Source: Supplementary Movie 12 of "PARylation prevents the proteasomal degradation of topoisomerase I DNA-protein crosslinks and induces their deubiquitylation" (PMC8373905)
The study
The authors track single molecules of human topoisomerase I (TOP1), an enzyme that cuts and rejoins DNA, in live human osteosarcoma U2OS cells, and test how PARylation and the proteasome affect TOP1 trapped on DNA by the drug camptothecin (CPT).

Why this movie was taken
It is one of a set of drug time courses (DMSO, CPT, CPT + PARG inhibitor, CPT + proteasome inhibitor bortezomib, BTZ). By file order this is most likely CPT (100 µM) + BTZ (10 µM); the supplement gives the number 12 to both the PARG inhibitor and the BTZ movies, so this is not fully certain. Cells express TOP1-HaloTag labelled with Janelia Fluor 549 (shown orange); bright spots are TOP1-HaloTag signal in the nucleus. Four panels, left to right, are labelled 0, 1, 15 and 90 min of the time course. Each is a short fast recording, played side by side; the printed clock runs from 0.00 to 9.98 s over 500 frames (about 0.02 s per frame). No scale bar in the frames.

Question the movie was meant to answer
Do the number and the motion of TOP1 molecules differ between the time points under this treatment?

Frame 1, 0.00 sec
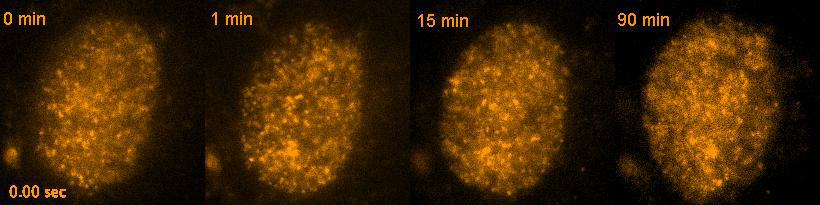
TOP1 relieves the DNA supercoiling that transcription and replication generate: it nicks one strand, stays covalently joined to the cut end through a tyrosine while the DNA swivels, then reseals it and leaves. Normally this cleavage complex is brief, so TOP1 alternates between diffusing and short binding. Camptothecin slots into the nick and blocks resealing, trapping the enzyme on DNA. From other work, trapped TOP1 is ubiquitylated and degraded by the proteasome, exposing the break for repair. If this is the bortezomib series, that disposal is blocked, so the movie asks whether trapped TOP1 persists and stays immobile.

TOP1-HaloTag fills what appears to be the same U2OS nucleus at all four times, with little signal in the surrounding cytoplasm. At 0 min, dense spots sit on a haze; at 1 min they stand out more sharply, as expected if more TOP1 is held still, since a fast-diffusing molecule smears even within about 20 ms. TOP1 remains abundant at 15 min. At 90 min it still occupies the nucleus but looks blurrier and grainier, which could mean fewer labelled molecules, more mobile ones, or just bleaching, focus or display scaling. Spots are too crowded to count as single molecules, and binding can be judged only once motion is seen.

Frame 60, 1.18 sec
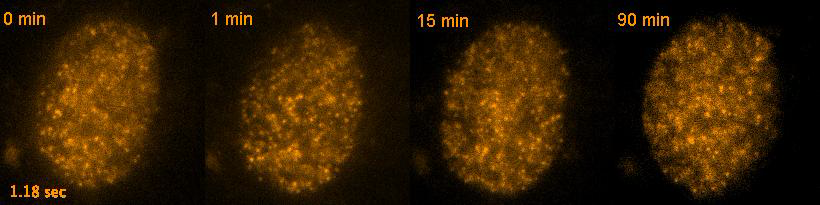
At 1 min, part of the TOP1 pool is staying put. Groups of spots near the middle of the nucleus keep much the same arrangement for about a second, while freely diffusing enzyme would cross several spot widths in that time. Something is therefore holding TOP1, as expected if camptothecin has locked it onto nicked DNA, although slow non-covalent chromatin binding would look similar. The 0 min pool turns over more: of the 64 strongest foci per nucleus, about 16 keep their sites through this 1.2 s at 0 min, against 25 to 27 at 1, 15 and 90 min. More TOP1 is thus immobile within the first minute, which fits rapid trapping, at least in this nucleus.

At 90 min, the nuclear haze thins and separate foci emerge. Some hold position for 0.6 to 0.8 s, and one of these is gone by 1.18 s, through release, bleaching or leaving focus. This weakens the earlier idea that the blur meant mostly mobile TOP1: some enzyme is still bound, which fits blocked disposal if this is the bortezomib series. The dimming is much too fast for degradation; dye bleaching or blinking is the likelier cause.

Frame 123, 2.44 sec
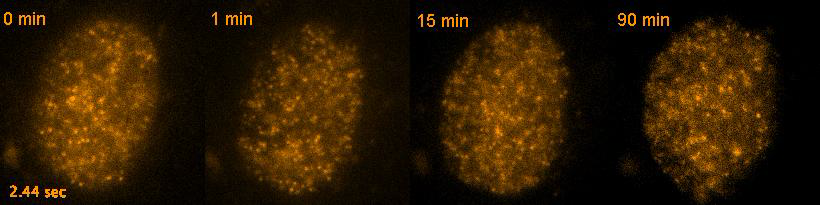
At 90 min, the nucleus holds two kinds of TOP1 behaviour side by side. Just below its middle, one focus stays at the same spot and at steady brightness throughout this 1.26 s. A neighbour strengthens in place and, clear by 1.8 s, is still there at 2.44 s. Around them, other bright patches come and go between views about 0.2 s apart, probably mobile or briefly bound enzyme, or dye blinking.

This strengthens the case for a long-held fraction beyond the 0.6 to 0.8 s seen before, as expected if camptothecin-trapped TOP1 escapes disposal under bortezomib. Repeated binding at one site could look the same, and ordinary chromatin binding is not excluded.

The 0 min nucleus again keeps fewer foci in place: about 13 of its 64 strongest last through the interval, against 30 at 1 min, 24 at 15 min and 35 at 90 min. The immobile share is therefore larger at all three later times, with no clear decline by 90 min, although this counts foci and not single molecules. The continued dimming at 90 min, about a fifth in this interval, still fits bleaching better than enzyme loss.

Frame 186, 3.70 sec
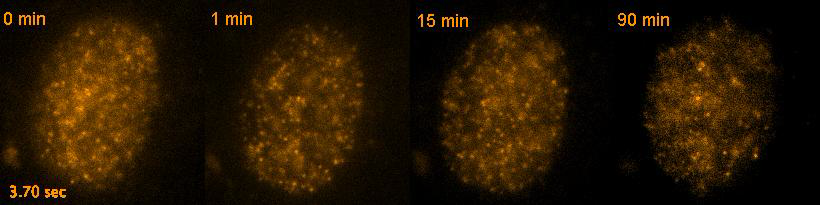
At 90 min, part of the TOP1 pool stays bound to chromatin longer than a second, while other molecules leave or go dark. Three foci, one near the middle of the nucleus, one just below it and one toward the edge, occupy the same places without a gap throughout these 1.26 s. The one just below the middle is the focus followed earlier, which extends its hold to about 3 s; the central one has now stayed for about 2.5 s. Since neither is interrupted, continuous tethering is likelier here than repeated rebinding.

A neighbouring pair does not last: one member fades at about 2.9 s, and the other is lost abruptly at about 3.4 s. An all-or-none loss is what bleaching or release of a single molecule would produce.

Long holding fits camptothecin-trapped TOP1 that has escaped disposal, but does not prove it. As the haze bleaches, foci stand out better, so clearer spots do not mean new binding. The difference from 0 min continues: about 11 of 64 strong foci there keep their sites through the interval, against 27 at 1 min, 20 at 15 min and 33 at 90 min.

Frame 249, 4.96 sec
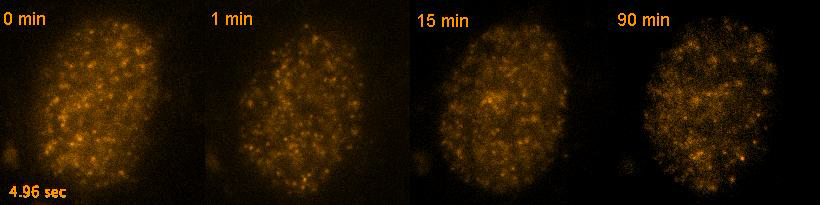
At 90 min, bound TOP1 foci end while new ones start. The focus just below the nuclear middle, held for about 3.4 s, is lost within about 0.1 s near 4.15 s, as expected when one molecule bleaches or lets go. The central focus stays bright until about 4.3 s, roughly 3 s after it was first followed, then weakens and is not distinct by 4.96 s, through release, bleaching or axial drift. A focus toward the upper edge appears abruptly at about 4.3 s and fades after about 0.6 s. One at the lower edge appears at about 4.6 s and remains. Binding therefore looks like a mixture of short and long stays, although dye lifetime caps what can be seen.

At 0 min, TOP1 rearranges substantially between views 0.2 s apart while the nuclear outline stays put, so the molecules, not the nucleus, are moving or blinking. Only about 18 of 64 strong foci there outlast the interval, against 27 to 33 at the later times. At 15 min, a central cluster persists from 3.8 to 4.96 s with changing shape, probably several molecules exchanging in one chromatin region.

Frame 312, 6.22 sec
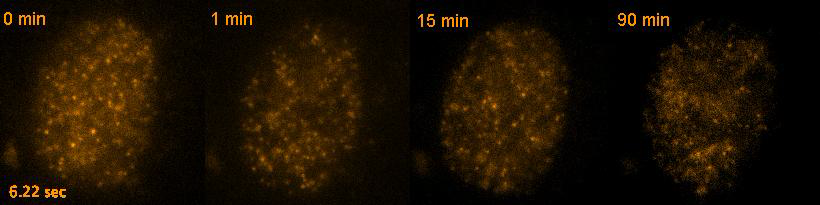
At 90 min, TOP1 stays concentrated in certain nuclear regions while some foci inside and around them hold still. The lower-edge focus seen starting at about 4.6 s holds its place until 5.76 s, goes dark for about 0.15 s, returns at the same spot and nearly the same brightness at 5.94 s and is gone again by 6.02 s. So short a gap suggests dye blinking on a tethered molecule, though rebinding is possible. A focus below the middle, brightest near 5.4 s, is not a brief visit: it stays at one site through the whole interval, as do discrete foci in the lower nucleus.

Two broader patches, one near the middle and one in the lower nucleus, look too wide for one molecule. The central one weakens after about 5.8 s, while the lower one intensifies at about 6.0 s. They are probably TOP1-rich regions where several molecules bind or exchange.

At 15 min, separate foci become visible within the central cluster, supporting the idea of several molecules, but the region stays about 1.5 times brighter than the nuclear average. At 0 min, about 15 of 64 strong foci outlast the interval, against 30 or 31 at each later time.

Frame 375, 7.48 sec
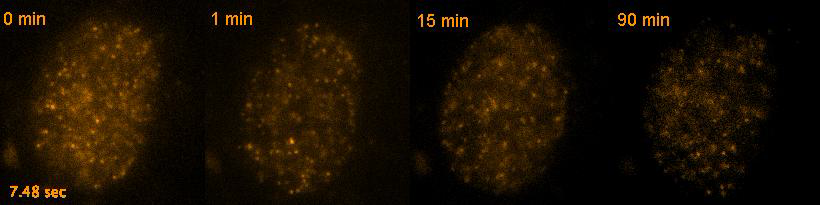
At 90 min, several TOP1 molecules are held in place on chromatin within the lower nucleus. The TOP1-rich patch there disperses by about 6.8 s and leaves separate foci. Two of them hold position through the whole interval, having already been in place before it, and a third, nearer the edge, stays from about 6.4 s to the end. A dimmer focus just below the nuclear middle also stays at one site throughout. At least part of that patch is therefore discrete, long-held foci, which strengthens the case for trapping, although repeated binding at the same sites is not excluded.

Other TOP1 is less durable. A focus at the nuclear edge is lost within 0.02 to 0.04 s at about 6.4 s, as expected for bleaching or release of one molecule, and a lower focus fades at about 6.8 s. The central patch strengthens after 6.4 s, changes shape, and is still brighter than its surroundings at 7.4 s, more like several molecules exchanging or drifting.

At 1 min, a bright focus appears at about 6.95 s and stays put to 7.48 s, so holding is not unique to 90 min. The 0 and 15 min nuclei differ little here, with about 23 and 24 of 64 strong foci outlasting the interval, against 29 at 1 min and 32 at 90 min.

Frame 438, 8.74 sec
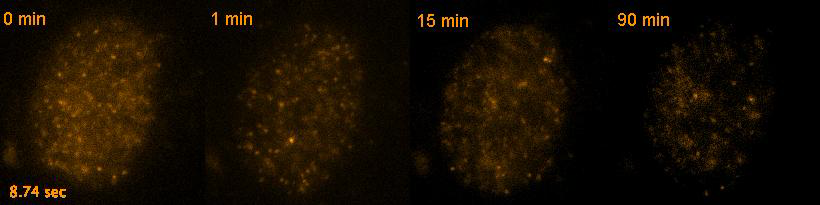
At 90 min, two TOP1 molecules, or pairs too close to separate, settle on chromatin toward one side of the nucleus and stay. Both foci appear at about 7.5 s and keep their sites through 8.74 s, the one nearest the edge the brighter of the two. Over more than a second, free enzyme would have left, and these foci sit in a thinly populated region, so exchange within a crowd is less likely here than in the central patches. They fit camptothecin-trapped TOP1, although stable non-covalent binding remains possible.

A third focus nearby is lost at about 8.1 s, while a broad spot below the middle stands out only near 8.3 s, probably a mobile or out-of-focus molecule. Several lower-nucleus foci end, through release or bleaching; one vanishes within a frame or two at 8.14 s after 4.7 s at one site. Another there, and the focus just below the nuclear middle, hold throughout.

The bright 1 min focus has now held for about 1.8 s, but it elongates by 8.0 s, so more than one molecule contributes. About 21 of 64 strong foci outlast this interval at 0 min, against 29 at 1 min, 24 at 15 min and 33 at 90 min, so holding remains commonest at 1 and 90 min.

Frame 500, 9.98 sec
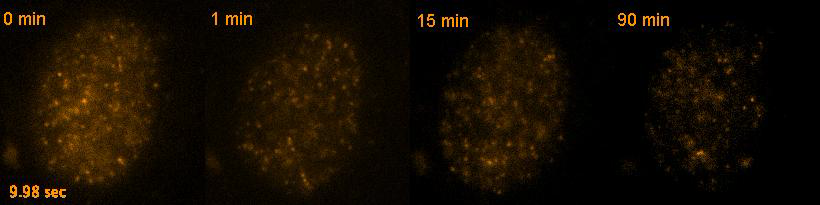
TOP1 is held in place on chromatin at all four time points by the end of the recording, including at 0 min. There, an isolated focus toward one side of the nucleus and a dimmer neighbour both keep their sites for the whole 1.24 s, while most surrounding TOP1 rearranges. Ordinary TOP1 binding can therefore also last over a second, unless the drug was already acting at 0 min, so trapping shows as a larger held share and not as the mere presence of held foci. About 18 of 64 strong foci outlast this interval at 0 min and 19 at 15 min, against 28 at 1 min and 33 at 90 min.

The bright 1 min focus keeps its brightness to about 9.65 s, about 2.7 s in all, then loses more than half of it abruptly, leaving two dimmer foci side by side. It was a small cluster of bound TOP1, and its brightest member bleached or was released. A 15 min focus near the upper edge holds from about 8.7 s to 9.65 s.

At 90 min, the edge focus and its neighbour remain to the end, now for about 2.4 s, while the central one is lost at about 9.4 s. TOP1 thus persists and stays largely immobile at 90 min, compatible with blocked disposal, although one nucleus cannot show that bortezomib is the reason.

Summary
TOP1 nicks one DNA strand, lets the helix unwind, then reseals it and leaves, so it normally alternates between diffusing and binding. Camptothecin blocks resealing and traps TOP1 on DNA. In other work, a related drug, SN38, slows TOP1 and lowers its level, and bortezomib partly prevents the loss without restoring mobility (PMC10290057).

TOP1 remained nuclear at all four time points, in what is probably the same nucleus. At 0 min most foci rearranged within a fraction of a second, although some held for over a second. At 1, 15 and 90 min more of the pool stayed put. At 1 min a small cluster held from about 6.95 to 9.65 s, then lost its brightest member. At 15 min a central TOP1-rich region persisted from 3.8 s while foci within it changed. At 90 min many foci held for 2 to 5 s, and one just below the nuclear middle for over 5 s to the end. Several foci vanished within a frame or two, as single molecules do when they bleach or leave. The dimming within each 10 s recording is too fast for degradation and is probably bleaching.

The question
The movie answers yes for motion, in this nucleus, and hardly at all for number. Averaged over the intervals, about 26% of the strongest foci kept their sites for the whole 1.2 s at 0 min, against 44% at 1 min, 38% at 15 min and 50% at 90 min. The difference is present from the first second, and the ordering does not follow bleaching, since the 90 min recording dims most. In the paper's DMSO series the share stays at 19 to 23% at all four times, while in its CPT series it rises from 23% at 0 min to 38% at 1 min and 36% at 90 min. TOP1 is therefore immobilised within about a minute of camptothecin and remains so at 90 min.

Whether bortezomib adds to this is not shown: 50% here against 36% with CPT alone at 90 min compares one nucleus with another, and chance linking of neighbouring foci adds several percent. TOP1 clearly persists at 90 min, compatible with blocked disposal, but its amount cannot be compared because foci crowd, dye bleaches and all four recordings are displayed at similar starting brightness. Calibrated tracking of many cells is needed.

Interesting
First, one 90 min focus vanishes at about 5.78 s and returns in place from 5.94 to 6.00 s at nearly the same brightness. This could be rebinding at a favoured DNA site or dye blinking on tethered TOP1. I favour blinking, with moderate confidence, because the gap is so short and the brightness matches. Fixed cells would reveal blinking, and two-colour HaloTag labelling could detect exchange.

Second, TOP1 repeatedly concentrates in broad patches, including the centre at 15 min and the lower nucleus at about 6.0 to 6.4 s in the 90 min recording. The enrichment is fairly clear, its identity a guess. Nucleoli are less likely after the drug, since camptothecin is reported to clear TOP1 from them rapidly (PMC5546437); transcriptionally active chromatin is another possibility. Nucleolar and RNA polymerase II markers, with transcription inhibitors, would test this.

Third, a body outside the nucleus carries signal beside it at all four time points and dims within seconds. It could be a micronucleus holding TOP1, a neighbouring cell's edge, or a lysosome with dye or autofluorescence. Its recurrence is fairly certain, its nature unknown. DNA and lysosome stains, and a dye-only control without HaloTag, would distinguish these.

